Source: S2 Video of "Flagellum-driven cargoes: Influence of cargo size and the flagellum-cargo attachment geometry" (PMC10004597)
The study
The authors use theory and simulations, together with earlier experimental recordings, to study how a micron-sized bead moves when one flagellum is attached to it, depending on the flagellar waveform, bead size and attachment geometry.

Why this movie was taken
It is the example experiment, the same recording as S1 Video with the bead's track added. A flagellum isolated from the green alga Chlamydomonas reinhardtii and stripped of its membrane (an axoneme) is attached by its basal end to a bead stated to be 1 micron in size, and is reactivated with 1 mM ATP. Single panel, greyscale, 2D imaging; the microscopy method is not given in this text. The blue curve is the position of the bead centre over time. The red ellipse and central mark around the bead are not explained, and are probably tracking overlays; the ellipse is larger than the stated bead size. The printed clock runs from 0 to about 1296 msec; many frames are repeats, so distinct images are about 3 msec apart. Scale bar 2 µm.

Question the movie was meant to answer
How does the bead move over time while the attached flagellum is active?

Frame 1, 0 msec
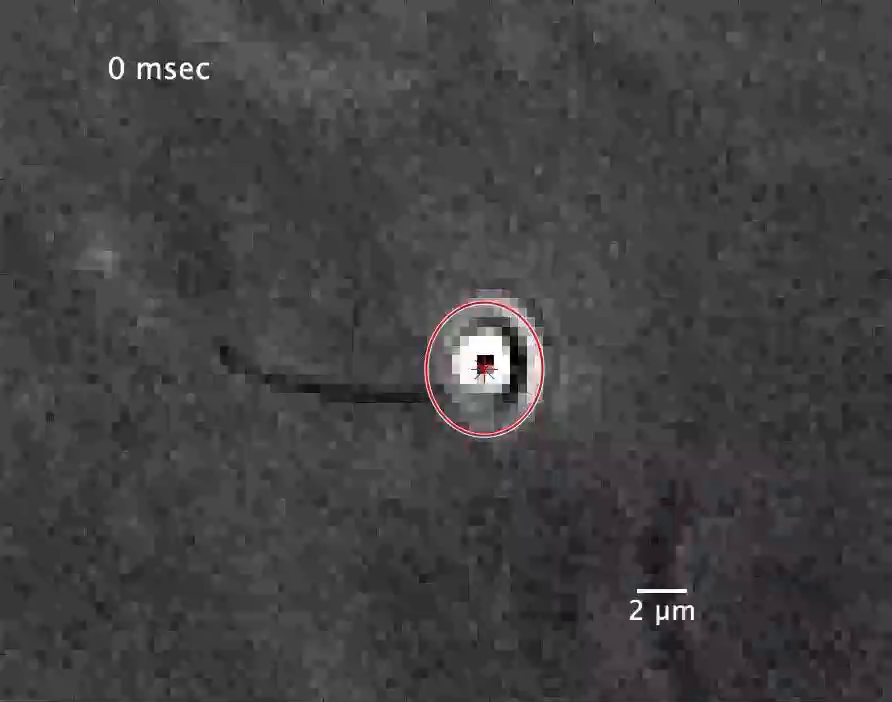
The system is a minimal biological motor pulling a cargo: a *Chlamydomonas* axoneme, the microtubule core of the flagellum, fixed by its basal end to a bead. From other work, the axoneme has nine doublet microtubules around a central pair. Dyneins on each doublet hydrolyse ATP and push on the neighbouring doublet, and because sliding is restrained, it becomes bending. With the membrane removed, the 1 mM ATP in solution reaches the dyneins directly, with no cell body to supply or steer them. Bends normally travel from base to tip, pushing the basal end forward, and the wild-type waveform is asymmetric, so free axonemes usually swim along curved paths. At this scale viscosity dominates, so the bead should move only while the axoneme drives it. The experiment asks how each beat shifts and turns the bead, and how load and attachment geometry shape its path.

Here the axoneme runs nearly straight away from the bead, then curves to one side toward its free tip, about 10 µm from the bead centre, so most of its length is in focus. It meets the bead's image off-centre, perhaps a sideways attachment, though the bright halo hides the junction. This shape may be one phase of a beat, but a single frame cannot show beating, and no track has accumulated.

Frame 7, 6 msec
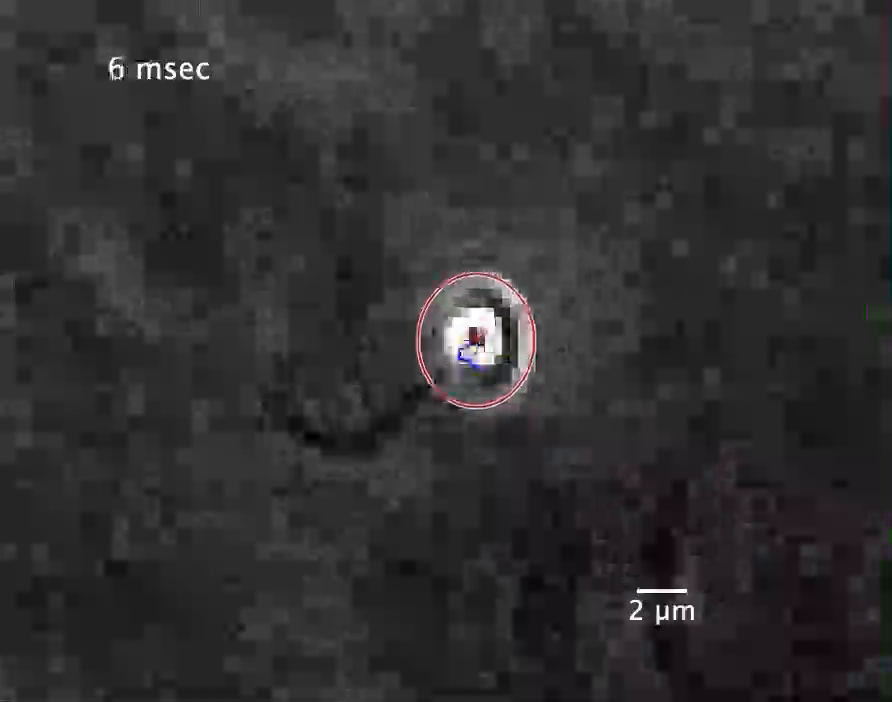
The axoneme is beating, so the opening shape was one phase of a stroke. By 3 msec it has bent strongly close to the bead, and by 6 msec that bend sits farther out while the part nearest the bead has straightened, consistent with a bend travelling from base to tip. Dynein-driven sliding has probably switched on, then off again, along successive stretches of the doublets.

The bead answers each shape change at once. As the axoneme curls, it draws its two ends together, and the bead steps back about 1 µm toward the tip. As the bend moves outward and the middle of the axoneme sweeps one way, the bead is pushed the opposite way and partly forward again. Its track therefore has a sharp corner: about 2 µm of path for 1.2 µm of mostly sideways displacement. With negligible inertia, drag on the moving axoneme sets the bead's direction from moment to moment. This seems less than a full beat, so net propulsion cannot yet be judged.

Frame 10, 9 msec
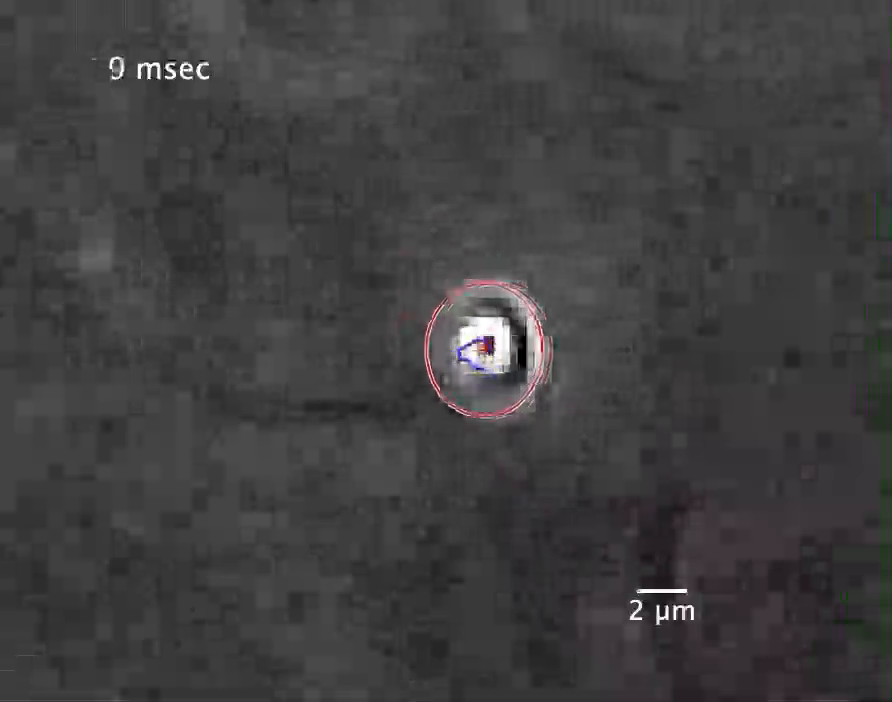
The axoneme is unbending, and this pushes the bead forward again. The deep curve of 6 msec has opened into a nearly straight filament, and the visible tip now lies about 11 µm from the bead centre, up from about 8 µm. Probably the bend has run out toward the tip while dynein-driven sliding behind it was undone. The outer part is too faint to show whether the bend left through the tip or flattened in place.

The bead's sideways motion has reversed. The middle of the axoneme sweeps back by about 1.5 µm, and the bead moves the other way, about 0.5 µm diagonally, as expected when the drag forces on the two must balance. The track now doubles back, so much of each step is cancelled by the next.

The visible filament lines up about 2 µm to one side of the bead centre, more than a 0.5 µm bead radius. The hidden basal stretch therefore probably curves toward the bead, perhaps as the next bend begins.

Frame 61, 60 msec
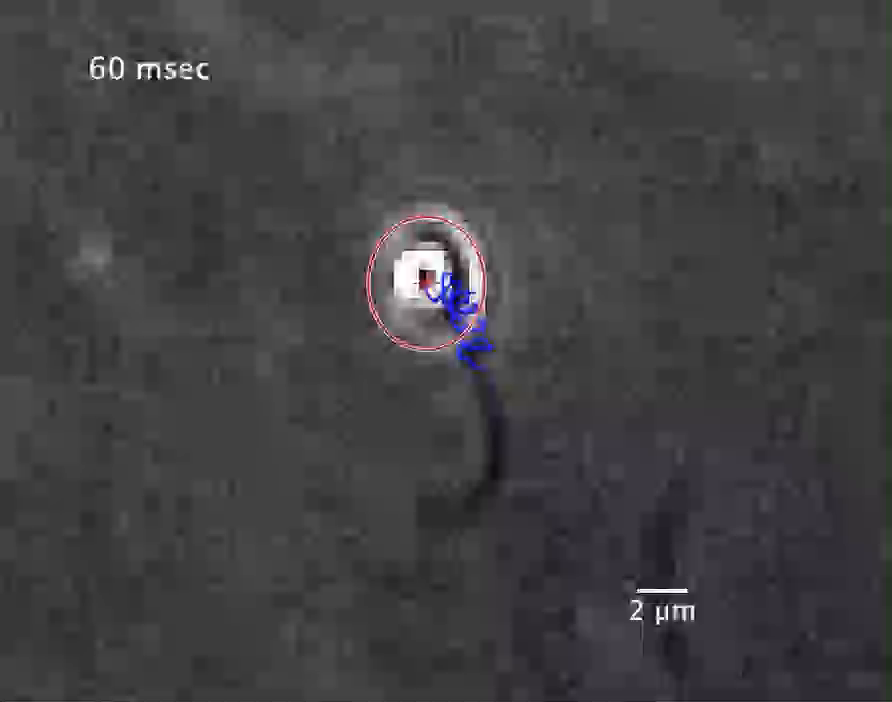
Repeated beats now add up to net propulsion: the axoneme pushes the bead basal end first, and the pair turns as it goes. The bead has moved about 3.2 µm since 9 msec, roughly 60-65 µm/s on average, along a chain of small zigzags and loops. These are the partly cancelled back-and-forth steps of successive beats, each leaving a small forward gain. The axoneme's heading swings by about 75°, and the bead's path bends in the same sense and by about the same amount.

The clear bends, at 33 and 60 msec, curl to the same side. This fits the asymmetric *Chlamydomonas* waveform, in which a standing curvature underlies the travelling bends and turns the swimmer.

Attachment may contribute too. In most views the axoneme's line passes the bead on the same side relative to its heading, even as the pair turns. This favours a sideways attachment over my suggestion that the offset at 9 msec was a new bend; the junction is still hidden.

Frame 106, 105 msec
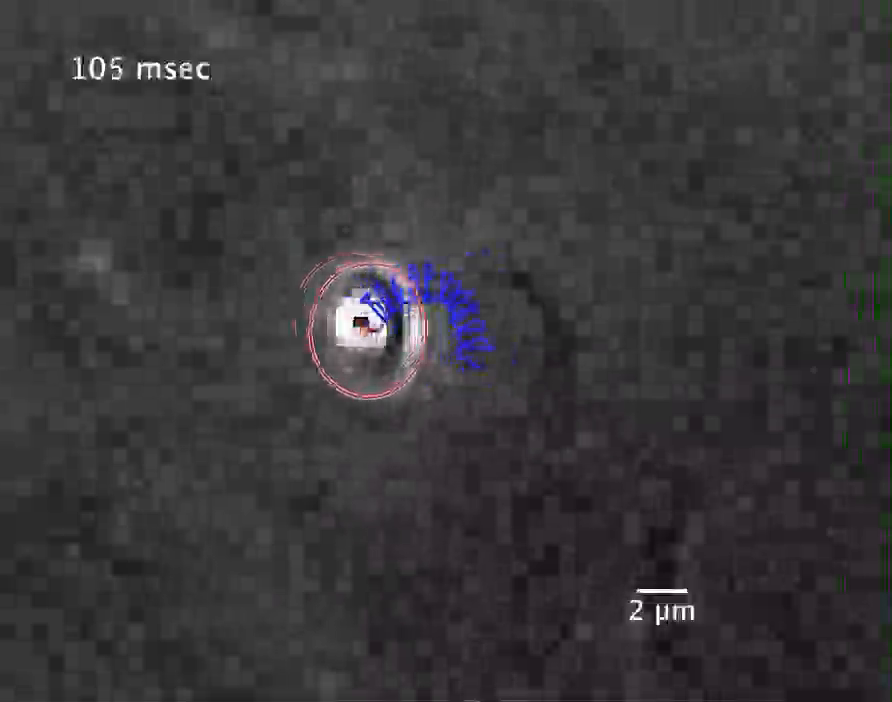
The axoneme keeps driving the bead forward, and the turning persists, so the path is becoming an arc. The bead shifts a further 2.8 µm or so in 45 msec, about 60-65 µm/s net as before, while the midline of its track turns by roughly 60° in the same sense as earlier. The propulsion therefore shows no sign of flagging, and ATP is probably not running short.

Each beat leaves one narrow tooth in the track. The bead swings across its path about once every 9 msec, so this stretch holds about five beats, near 110 per second. Each tooth is about 1 µm across the path but gains only about half that along it, because opposing sweeps mostly cancel sideways.

The axoneme passes from nearly straight at 90 msec to arched at 105 msec, again curling to the same side. The pair turns toward that concave side, as standing curvature predicts. The axoneme's line still passes on the outer side of the bead, so off-centre bead drag would probably add to the same turn. These causes cannot be separated here.

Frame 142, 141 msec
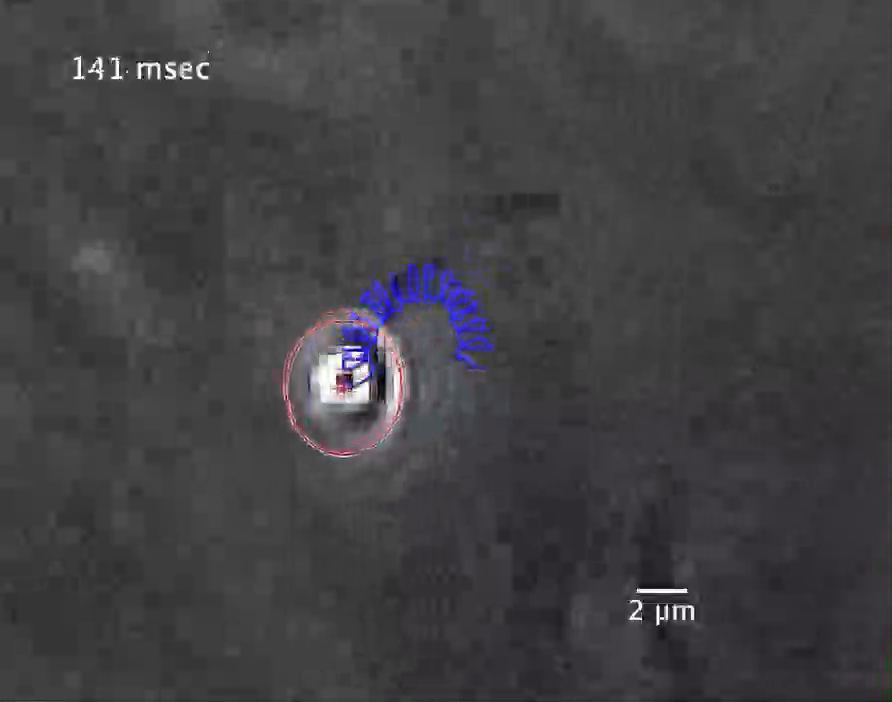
The axoneme repeats nearly the same stroke, and each stroke moves and turns the pair by a similar small amount, so the bead's path is closing toward a circle. It gains another 2.1-2.3 µm in 36 msec, again about 60 µm/s net. The track's midline now covers roughly half a circle. With its teeth the loop spans 5-6 µm, smaller than the axoneme is long. The tight, even curve suggests a built-in bias, such as standing curvature, off-centre attachment or both, rather than random reorientation.

The shapes recur: the axoneme is arched at 111 and 129 msec and nearly straight at 117 and 135 msec. With the similar straight shapes at 0, 9 and 90 msec, this supports a beat of about 9 msec, near 110 per second, and the first 9 msec was therefore close to one full beat. Each beat gains about 0.5-0.6 µm and turns the pair by about 13°.

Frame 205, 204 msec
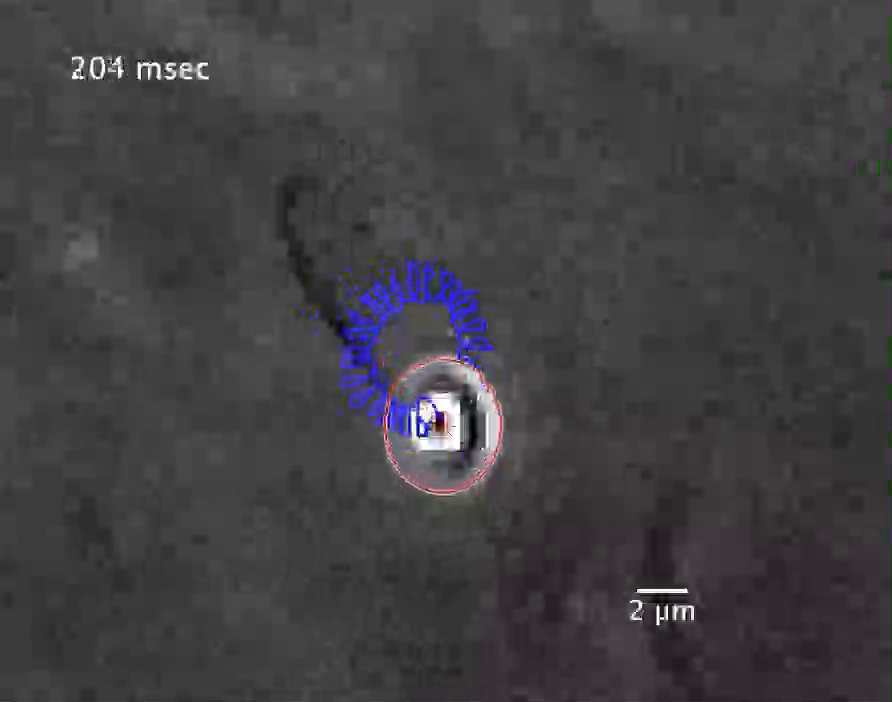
The axoneme keeps the same stroke, so the bead has now driven through about three-quarters of a circle roughly 5 µm across. In 63 msec the bead moves 4 µm in a straight line, but part of that is the swing within a beat. Averaged over beats, it follows about 3.4 µm of arc, near 55 µm/s. The axoneme's heading and the path's midline both turn by about 80-100° in the same sense. The pair therefore turns nearly as one unit, with the axoneme trailing outside the circle and still curling toward its inside when arched, as at 183 msec. At this rate one lap should take about 260 msec.

The axoneme is nearly straight at 153, 162 and 171 msec, which supports the 9 msec beat. Seven beats here give about 12° of turn each, close to the earlier value. Such regularity suggests that dynein cycling, standing curvature and attachment geometry are all stable. Because most of the axoneme stays visible, the motion is probably close to planar, although its slight out-of-plane tilt cannot be measured.

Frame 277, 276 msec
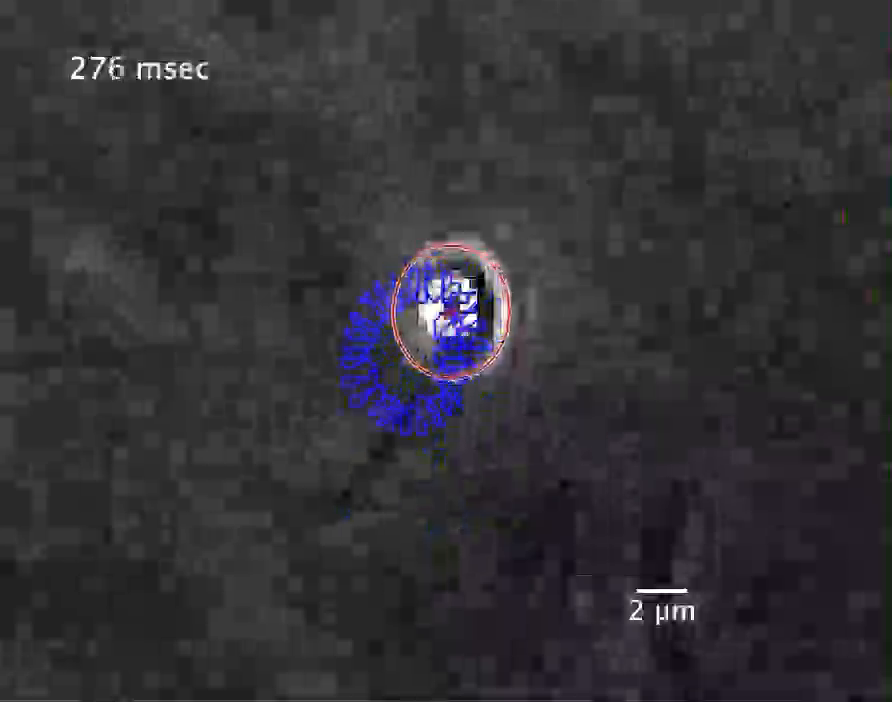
The axoneme has driven the bead around its first full circle and into a second lap. At about 255 msec the bead, averaged over its beat, passes within about 1 µm of its starting point, close to the predicted 260. The small miss hints that the circle's centre has already shifted slightly.

Over these 72 msec the axoneme's heading and the bead's direction of travel each turn by about 100°, so the two still turn as one unit. Along the arc this is about 3.5-3.9 µm, or 50-55 µm/s averaged over beats. The axoneme is nearly straight at 216 and 252 msec and deeply arched toward the inside of the circle at 228. These phases fit the 9 msec beat, giving eight beats of about 13° each.

The unchanged turning sense suggests that the axoneme has not rolled over: a half-roll would put its curl on the other side. Thermal jostling is probably too slow to redirect it within one lap. By 276 msec most of the axoneme is too faint to judge its shape.

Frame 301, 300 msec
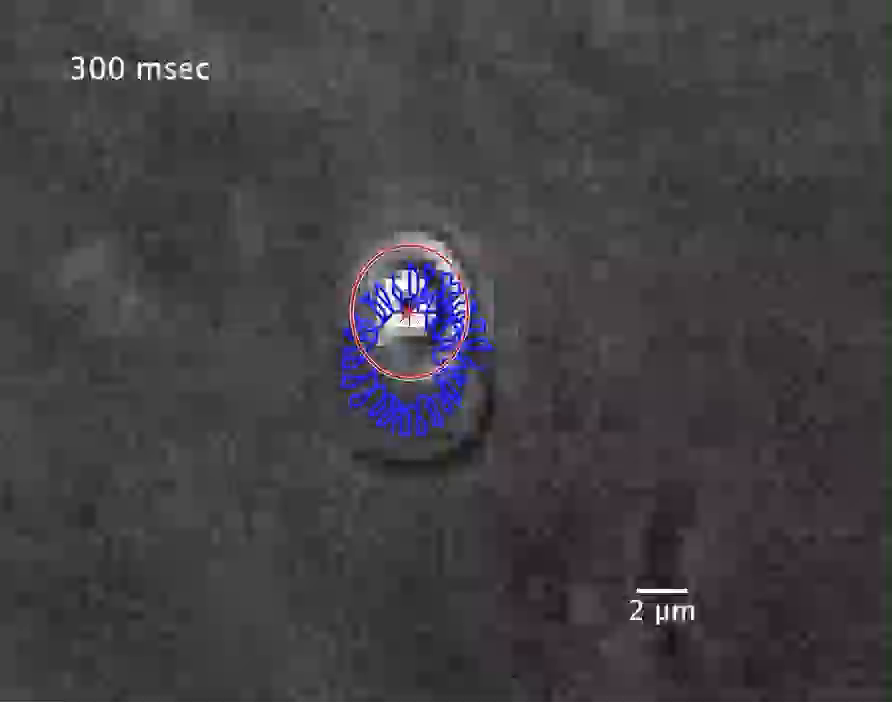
The axoneme keeps its regular beat, carrying the bead farther into its second lap: about 1.6 µm in 24 msec, or 60-65 µm/s. At 288 and 297 msec, one beat apart, it is straighter and its visible outer part has turned by roughly 20° in the usual sense, supporting the 9 msec period.

Between 297 and 300 msec, the axoneme curls into a deep hook and the bead steps back about 0.9 µm toward the tip, as at the start of the movie. A similar backward step at 288-291 msec marks the same part of the beat. Each tooth in the track is therefore probably this recoil and its recovery.

These steps now point across the path, toward the inside of the circle. The hooked axoneme reaches around the circle's far side, so my "trailing outside" and "basal end first" were too simple. Here the pair seems to spin about a point between bead and axoneme, so the bead drifts largely sideways.

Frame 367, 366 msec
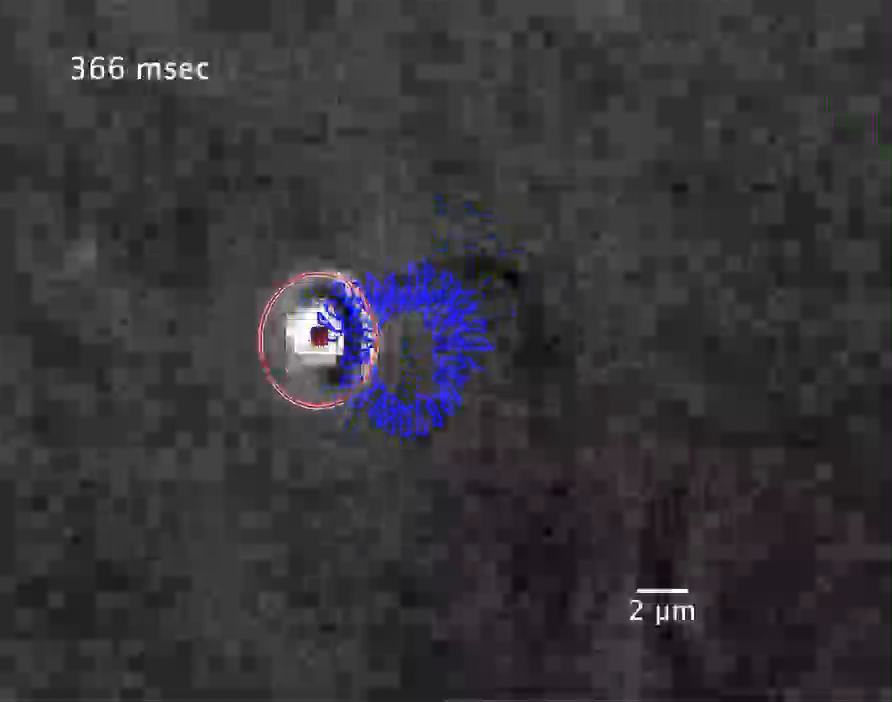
The axoneme keeps beating and turning in the same sense, but the bead is no longer retracing its first lap. Its second path has swung outward, reaching roughly 1 µm beyond the old track by 366 msec. From 312 to 366 msec, six beats, the bead moves about 3.6-3.8 µm. Averaged over beats it travels at about 60 µm/s, as before.

The push and the turning both look unchanged. The direction of the bead's recoil, which rotates with the axoneme, turns by about 80°, or 13° per beat. The bead advances only about 55-60° around the first circle's centre because the circle itself has moved. A whole-circle shift of about 1 µm therefore explains the outward path better than weaker turning. Slow fluid drift, thermal jostling or slightly uneven turning could each move the centre.

At 366 msec the axoneme appears to reach across the circle and curl down its far side, roughly the 300 msec hook turned by a quarter-circle. Curl and bead still rotate together, so the axoneme has probably not rolled over.

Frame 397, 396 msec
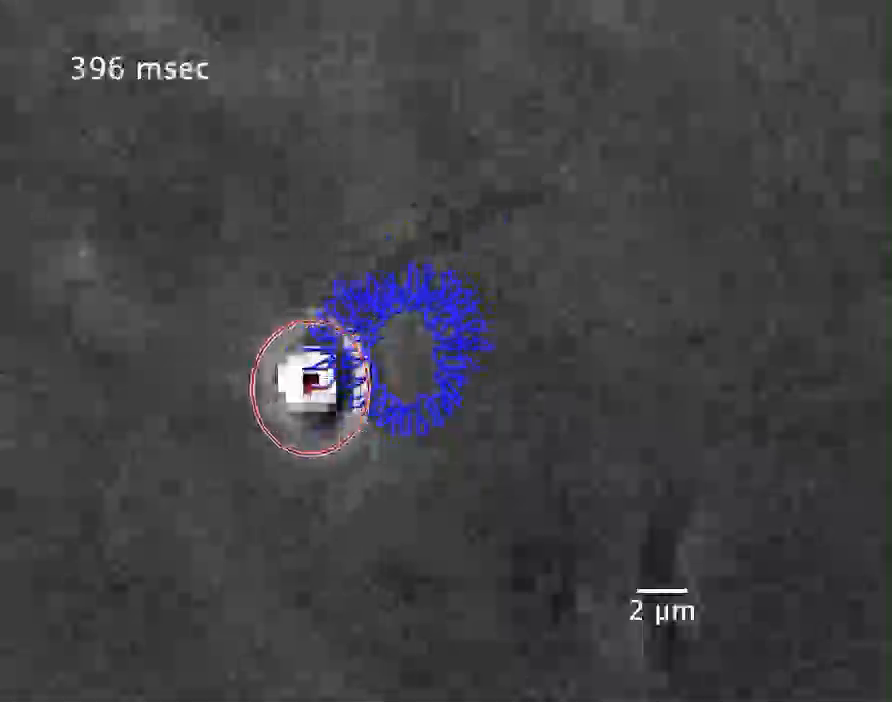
The axoneme keeps its regular stroke, and the bead now shows it as a repeating push and pull. At 372, 381 and 390 msec, 9 msec apart, the bead sits about 1 µm closer to the circle's centre than just before or after. At 390 msec the axoneme is deeply arched, whereas at 387 and 396 it is much straighter. The inward step is therefore probably the recoil as the bend draws the two ends together, largely undone when the axoneme unbends.

What survives is a net shift of about 1.6-1.8 µm in 30 msec, 55-60 µm/s, so the motor shows no clear slowing. From 387 to 396 msec the line from bead to visible tip turns by about 10°, and the recoil direction turns by about 12° per beat over the whole interval, close to the usual value. The bead still runs outside its first lap.

At 390 msec the axoneme emerges behind the moving bead before arching over the circle. My "largely sideways" was thus too strong: the basal stretch still trails the bead.

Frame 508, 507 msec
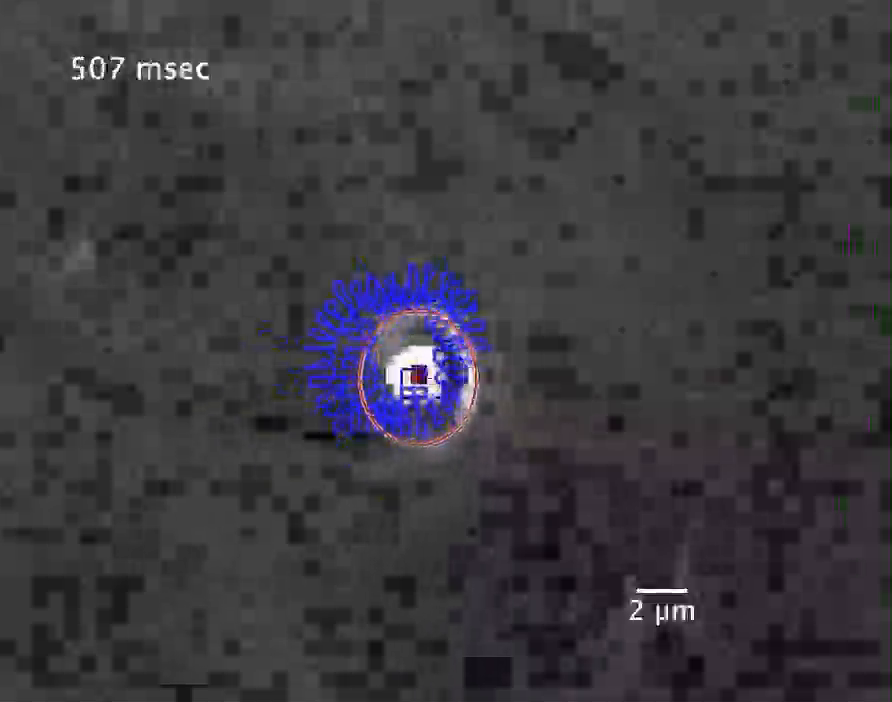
The axoneme keeps the same beat and turning sense, carrying the bead around the far half of its second lap. This lap is no wider than the first. After running outside the old path, the bead rejoins it by about 432 msec and by 507 msec has cut inside it. The whole circle has therefore shifted by about 1-1.5 µm. Slow fluid drift or jostling explains this better than lasting weaker curvature.

At 396, 414 and 432 msec, two beats apart, the axoneme is nearly straight, about 11 µm from bead centre to tip, and turns by about 13-14° per beat. From 453 msec the views fall a third of a beat later: at 453 the visible axoneme has swung outward while the bead sits farther in, as their opposing drags predict.

Averaged over whole beats, the bead covers only about 45-50 µm/s here, less than before, so the dip is not just a matter of stroke phase. The beat rate stays near 110 per second and turning near 12° per beat, so the motor has probably not weakened. The bead is now heading roughly against the direction in which its circle has shifted, so that shift would subtract from its speed. By 507 msec the axoneme is too faint for its shape to be judged.

